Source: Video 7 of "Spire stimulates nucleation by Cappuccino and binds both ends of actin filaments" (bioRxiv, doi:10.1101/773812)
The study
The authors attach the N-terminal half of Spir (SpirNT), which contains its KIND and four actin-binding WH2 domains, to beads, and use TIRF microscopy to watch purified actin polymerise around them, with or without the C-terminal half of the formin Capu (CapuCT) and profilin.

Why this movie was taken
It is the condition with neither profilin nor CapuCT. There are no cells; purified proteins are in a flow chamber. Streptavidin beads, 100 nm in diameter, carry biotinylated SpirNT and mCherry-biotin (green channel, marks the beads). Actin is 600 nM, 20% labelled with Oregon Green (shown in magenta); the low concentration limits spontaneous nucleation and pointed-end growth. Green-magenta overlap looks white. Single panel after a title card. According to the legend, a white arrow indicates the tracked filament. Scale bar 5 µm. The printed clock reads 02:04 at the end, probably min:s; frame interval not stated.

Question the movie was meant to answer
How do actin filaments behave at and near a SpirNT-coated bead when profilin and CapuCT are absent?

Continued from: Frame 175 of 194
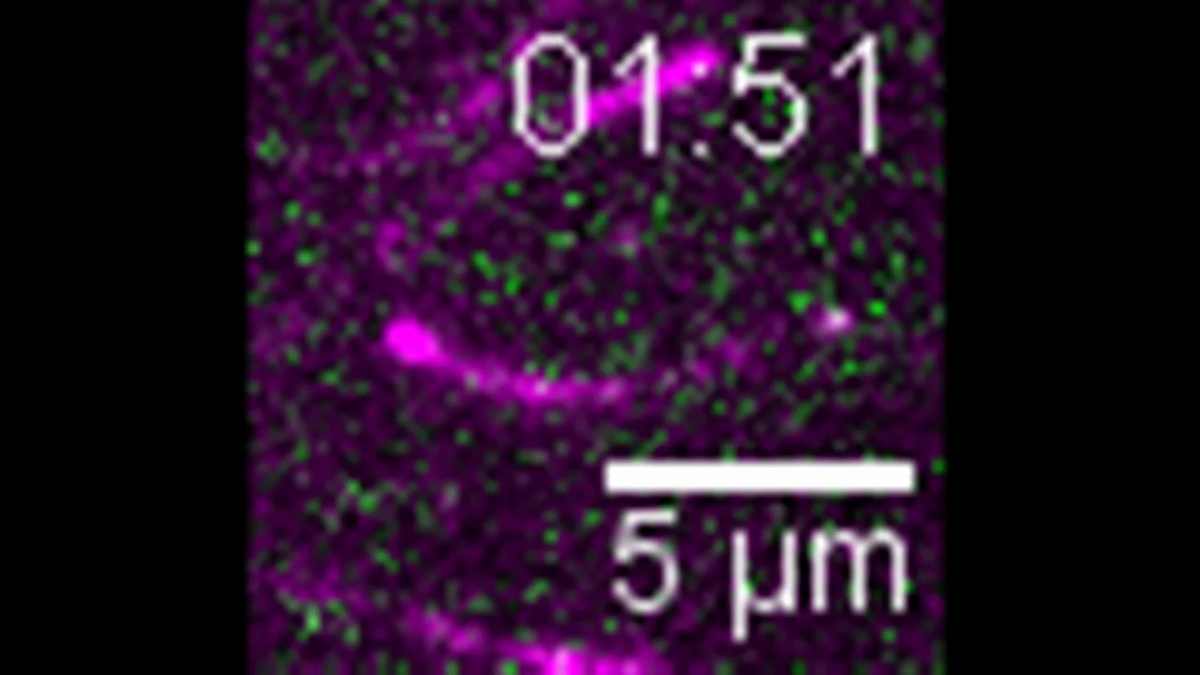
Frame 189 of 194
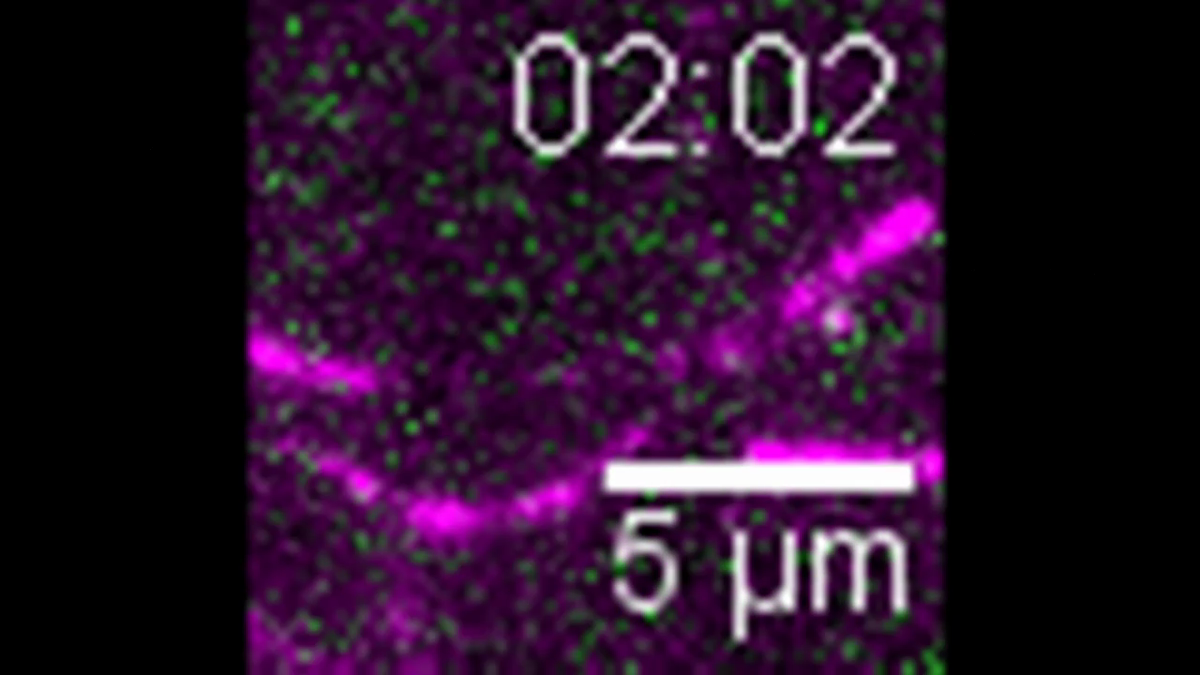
SpirNT's bead holds its place while the outer filament swings about 3.5 µm between 1:52 and 1:56, and the grip then survives closer contact with neighbours. At 1:57 one filament crosses or lines up with the outer segment. By 2:01 it appears to lie along the tethered filament, its bright end projecting about 1.5 µm past the bead; by 2:02 it is angling away. That projection is probably the neighbour overlapping, as sudden growth from the held end would be far too fast.

A much brighter mCherry body, probably a second bead or a cluster of beads, appears about 1.3 µm from the tethering bead at 1:59 and is gone by 2:01. It passes without visibly taking the filament.

The bright spot stays near the tip through these swings, so it probably belongs to the filament, making my tip-depth explanation less likely. At 2:02 a strand extends nearly 3 µm beyond it at a bend, probably another filament touching or crossing; annealing cannot be judged from one frame.

The filament measures about 8 µm at 1:57–2:01, compatible with continued barbed-end growth. Its inner segment is faint, but landmarks about 1.8 and 3.9 µm from the bead reappear at 2:02, which argues against a break.

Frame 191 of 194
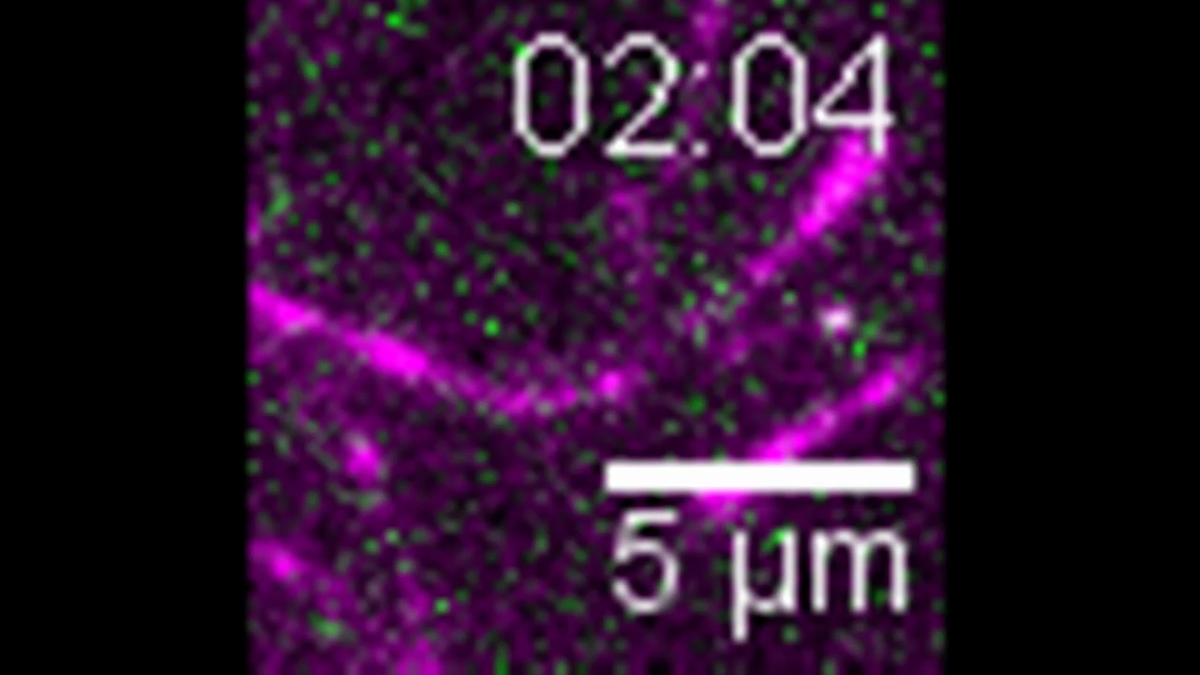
SpirNT's bead probably still holds the filament as its outer part swings about 2.6 µm in 2 s. Actin still overlaps mCherry at the pivot, though monomers bound to the bead's WH2 domains could add to that spot. The landmarks are stronger evidence: they still lie about 1.7 and 3.9 µm from the bead, which argues against a late break, although the inner segment is too faint to trace throughout.

The bright spot remains roughly 7.5 µm from the bead, but a smooth strand now continues to the field edge. Its extra 2.5 µm or so is too long for 2 s of growth. A neighbour from that side has probably lined up with the tip again; annealing cannot be excluded. The neighbours near the bead have moved without dragging it, supporting passing overlap for the earlier projection.

Over two minutes, the filament grew from about 1.7 to roughly 8 µm, with landmarks fixed relative to the bead. This best fits SpirNT retaining the pointed end while the barbed end grows freely, without profilin or CapuCT. Polarity is inferred, and nucleation by SpirNT was not seen.

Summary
SpirNT's WH2 domains bind actin, and on the bead they probably form the grip that holds one filament end. The bead creeps by less than 1 µm over the movie, presumably stuck to the glass, while the filament pivots and bends about it thermally. A filament of about 1.7 µm is present at 0:00; its nucleation was not seen. From about 0:06 an mCherry spot marks its held end. The filament reaches about 3.7 µm by 0:39, 4.8 µm by 0:58, 5.9 µm by 1:16, 7.8 µm by 1:51 and roughly 8 µm by 2:01, gaining about 1 µm every 18 s throughout. Patches about 1.1, 1.8 and 3.9 µm from the bead keep their distance while new length appears beyond them, so actin adds at the free end. A short piece of actin appears beside the bead at 0:31 and is gone by 0:33. From 0:46 neighbours repeatedly touch, cross or align with the filament. Contacts that could be followed separated without visible annealing or detachment. At 1:59 a brighter bead or bead cluster passes close by without taking the filament. By 2:04 the inner segment is faint and a neighbour probably overlaps the tip, so final length is uncertain, but the landmarks still sit at their earlier distances.

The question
The movie answers this partly. For one filament, a SpirNT bead holds an end for about two minutes while the other end elongates, without profilin or CapuCT. Frames 65–111 show the growth best: the inner patches stay put while the segment beyond them lengthens. Frames 113, 133 and 165 show the pivot, and frame 175 shows further length with the landmarks unmoved. The held end is most probably pointed, because 600 nM actin should barely extend pointed ends; polarity was not measured directly. Nucleation and severing were not seen. One filament, with no bare-bead control here, cannot give the frequency, typical duration or SpirNT-dependence of retention. In the companion movie with profilin, a SpirNT bead also holds a filament for minutes and then loses it, so retention need not be permanent.

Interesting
1. The free end gained about 0.055 µm/s, or some 20 subunits per second, several-fold above published rates for 600 nM actin. The clock, actin concentration or buffer may differ from what I assumed. Surfaces densely coated with WH2 domains can speed nearby barbed ends in other work (PMC5753033), but here the growing tip lies micrometres from the bead, so acceleration by SpirNT is less likely. The steadiness is fairly sure, the cause unknown. Measuring bead-free filaments in the same chamber would test this.

2. The filament swings by up to about 6 µm at its tip, yet the held end stays put. This could mean a flexible attachment of one or a few SpirNT molecules, or a swivelling bead. The pivoting is clear, the number of bonds a guess. Varying SpirNT density and applying flow would measure grip strength; WH2 mutants would identify the binding site.

3. The bead-proximal segment dims steadily, to well under half its early signal, while distal actin stays bright, as expected if older subunits bleach and fresh ones join at the tip. Lifting from the glass or SpirNT-dependent thinning is possible but less likely, since the landmarks persist. The actin spot on the bead does not dim in the same way. Fresh labelled monomers exchanging on the WH2 domains could replenish it, but brief short filaments or bleed-through between channels could too. I am fairly sure of the dimming, and the exchange is a guess. Varying illumination, or adding differently labelled actin midway, would separate these and confirm where growth occurs.

